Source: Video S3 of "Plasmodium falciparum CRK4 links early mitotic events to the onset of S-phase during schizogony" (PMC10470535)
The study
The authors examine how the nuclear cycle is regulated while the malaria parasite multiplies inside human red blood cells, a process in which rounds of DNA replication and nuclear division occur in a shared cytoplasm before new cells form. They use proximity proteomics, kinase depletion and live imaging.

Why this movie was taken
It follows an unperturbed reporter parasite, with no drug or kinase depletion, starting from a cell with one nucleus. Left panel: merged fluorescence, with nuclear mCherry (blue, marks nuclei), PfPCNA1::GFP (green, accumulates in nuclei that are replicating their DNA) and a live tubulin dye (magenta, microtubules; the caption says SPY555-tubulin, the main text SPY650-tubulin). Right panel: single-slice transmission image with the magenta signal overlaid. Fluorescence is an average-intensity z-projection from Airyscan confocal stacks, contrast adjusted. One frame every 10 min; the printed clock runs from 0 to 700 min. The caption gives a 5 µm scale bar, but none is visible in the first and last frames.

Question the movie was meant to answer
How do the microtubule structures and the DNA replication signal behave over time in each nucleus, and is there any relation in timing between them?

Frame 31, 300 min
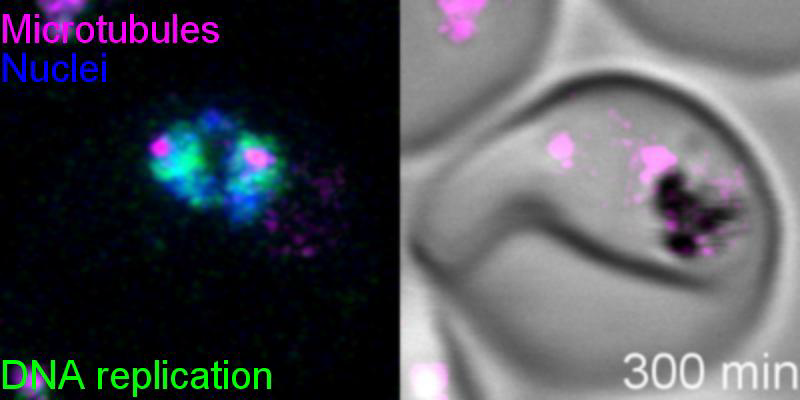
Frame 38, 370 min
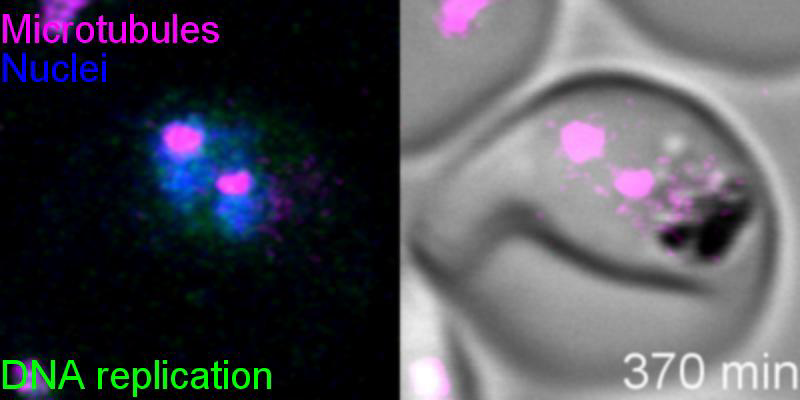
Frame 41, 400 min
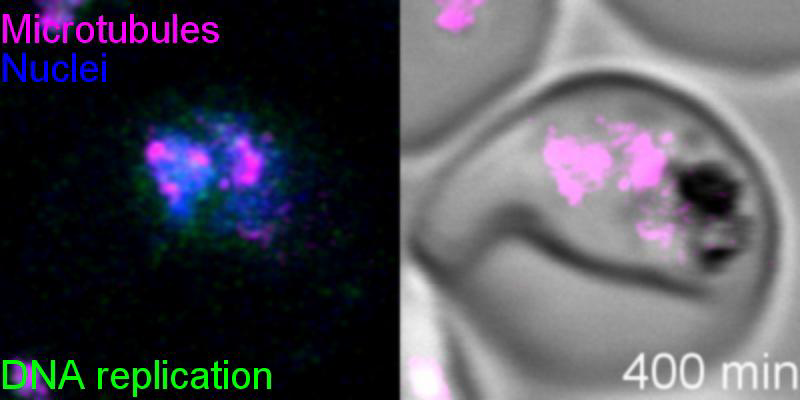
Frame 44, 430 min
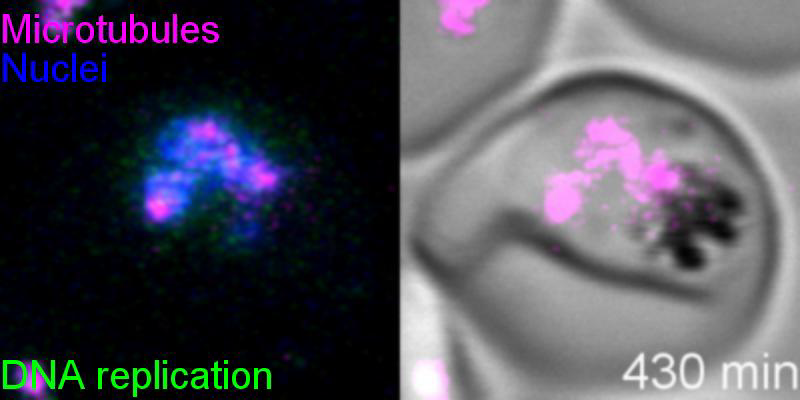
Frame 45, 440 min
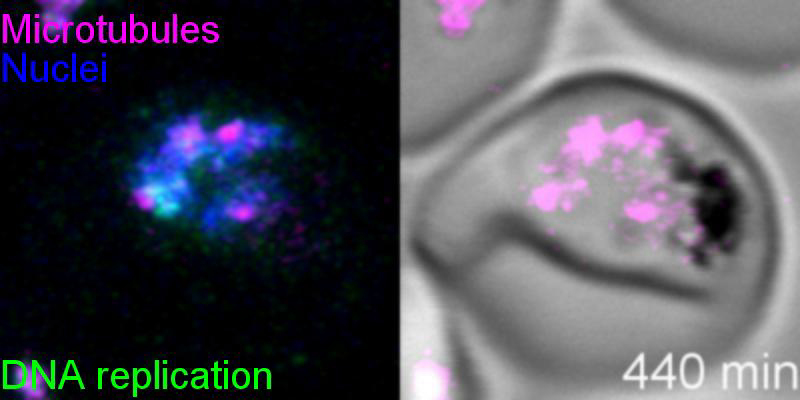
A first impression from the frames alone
Sisters replicate in step when they still look joined, and out of step when a gap separates them. Seen: at 290 to 320 min the sisters start together, with an mCherry body between them and a clamp-bearing arc joining them by 320 min. At 550 to 570 min the outer daughter's products start together as one nearly continuous clamp-filled strip with foci at opposite ends. By contrast, the outer daughter and its neighbour are divided by a dark gap at 460 min and started about 10 min apart. Inference: S phase may begin before the nuclear envelope finishes fission, so a shared nucleoplasm would synchronise sisters and early fission would let them drift. Projection overlap could mimic a connection, and there are few pairs.

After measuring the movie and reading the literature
Looking joined does not predict replication timing
In one malaria parasite, two secure pairs of sister nuclei each started copying DNA within the same 10-minute frame, though one pair looked divided by a deep gap and the other looked joined, so the picture does not show that being joined makes sisters start together.

The needed test, whether sisters share one nuclear envelope when S phase begins, cannot be run: the movie is a flat projection without an envelope marker. A second need, knowing which nuclei are sisters, is met for only 2 of 4 pairs.

Those two are the products of the first nucleus and of the isolated outer nucleus. Each pair gains PCNA in one frame, at 290 and 550 min. Their apparent connection is opposite. The first has a deep gap, with mCherry falling to 35-41% of the dimmer nucleus along the best path and 9-17% along a straight line; the other keeps 81-96% along the best path, less (60-64%) in raw blue at 550. So 1 of 2 secure pairs fits 'together when joined' and 1 of 2 starts together while looking parted. Fig 4A prints that counterexample.

The 'gap, out of step' half is weaker. The outer daughter leads its neighbour by one frame, a true lag of 0 to 20 min that overlaps 'together'. They were well joined at onset (81-100% along the best path at 430-440) and still 60-73% at 450-460. Nor is it certain they are sisters: tubulin links the neighbour more to a right-hand nucleus than to the outer daughter. A fourth candidate pair, on the right, starts about 20 min apart; its gap at 440 suits the first reader, but its best path at onset does not, and its sisterhood is unproven.

Three assumed non-sister pairs reach 78-100%, though one may be a true pair. Crowding alone can therefore look like a bridge. The green arc over the first pair appears 20-30 min after onset, and the mCherry body between them resembles the PCNA-poor lobe of the earlier single nucleus.

Variable sister timing is known. PMC13408688 measured 55 pairs in the same type of reporter, found delays clustered at zero and one S phase, and modelled competition for a shared resource. Here GFP in non-replicating nuclei falls while others replicate, as that predicts, but total GFP rises too, the fall is absent at 490-550, and one nucleus starts before another has finished. The mechanism is untested in this cell.

Overlap of S phase with late fission remains plausible, since shared envelopes before fission and early commitment to the next mitosis are reported. It needs an envelope marker and photobleaching. The other two movies lack PCNA. From one parasite, the timing is seen, the link to connection is not supported, and nothing new is left standing.

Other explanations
1. Shared nucleoplasm before envelope fission synchronises sisters (first reader). FOR: pair 3; pair 4's gap at 440; dumbbell envelopes with a DNA-free bridge before fission are known (PMC8620465), and such a bridge could be too thin to see in pair 1. AGAINST: secure pair 1 is gapped yet together; pair 2, if sisters, is joined at onset yet one frame apart; continuity is not specific to sisters. About 7%.
2. A shorter wait from anaphase to S phase leaves less time to drift. FOR: pairs 1 and 3 start soon after spindle extension; pair 4 waits longer and lags about 20 min. AGAINST: pair 4 sisterhood unproven; 2 secure pairs. About 20%, compatible with the best explanation.
3. Projection makes false bridges. FOR: controls at 0.78-1.00. AGAINST: one control (T/TR) may be a true pair. Explains the look, not the timing. About 80% for the look.
4. The first reader's L/T contrast is not between sisters at all. FOR: tubulin links T to TR more than to L. AGAINST: L and T start nearly together and share an mCherry neck at 430-440; close foci can touch by chance. About 35%.
5. The mCherry body between pair 1 is a leftover midbody. AGAINST: the single nucleus at 80-110 min has a similar GFP-poor lobe (supplied sheets; Fig 4A). About 25%.

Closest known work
Nearest: PMC13408688 (opened in passages). Same type of PCNA1::GFP and mCherry reporter; 55 sister pairs; delays bimodal at 0 and 1 S phase; explained by a limiting, sequentially allocated pool. Same: together and lagging sisters. Different: no nucleoplasmic-continuity test in the passages read. Left as new here: nothing supported, only the untested continuity idea.
PMC9980825 (opened): review; sister asynchrony arises mainly between division and the next S phase; a genetically encoded envelope marker is lacking.
PMC10727503 (opened): commitment to the next mitosis can precede completed karyokinesis, judged from centriolar plaque extensions, not S phase.
PMC8620465 (opened): shared dumbbell envelope before fission; several spindles in one nucleus after MCMBP loss; no S-phase timing.
PMC7302870 (opened): connected 2n and 4n nuclei in late schizonts; no timing.
PMC8473725 (opened): spindle stages in closed division.
The 2022 primary study behind the reporter could not be opened (a check used a guessed id); known only through later papers.

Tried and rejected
MCherry line and best-path connectivity, 12 settings plus raw blue: does not order with synchrony; controls high. Onset asymmetry as a finer clock: left/right 1.2 at 290, 2.0-3.3 at 440, 1.4 at 550; hints that L leads T but relies on hand-placed discs. Whether T was on at 440: unresolved. Tubulin links to fix lineage at 420-440: did not support L/T as sisters and did not settle the alternative. Pool depletion: non-replicating GFP falls, but total GFP rises, so not a clean test. Videos S1 and S2: no usable pairs. Divisions at 580-700 min: too crowded.

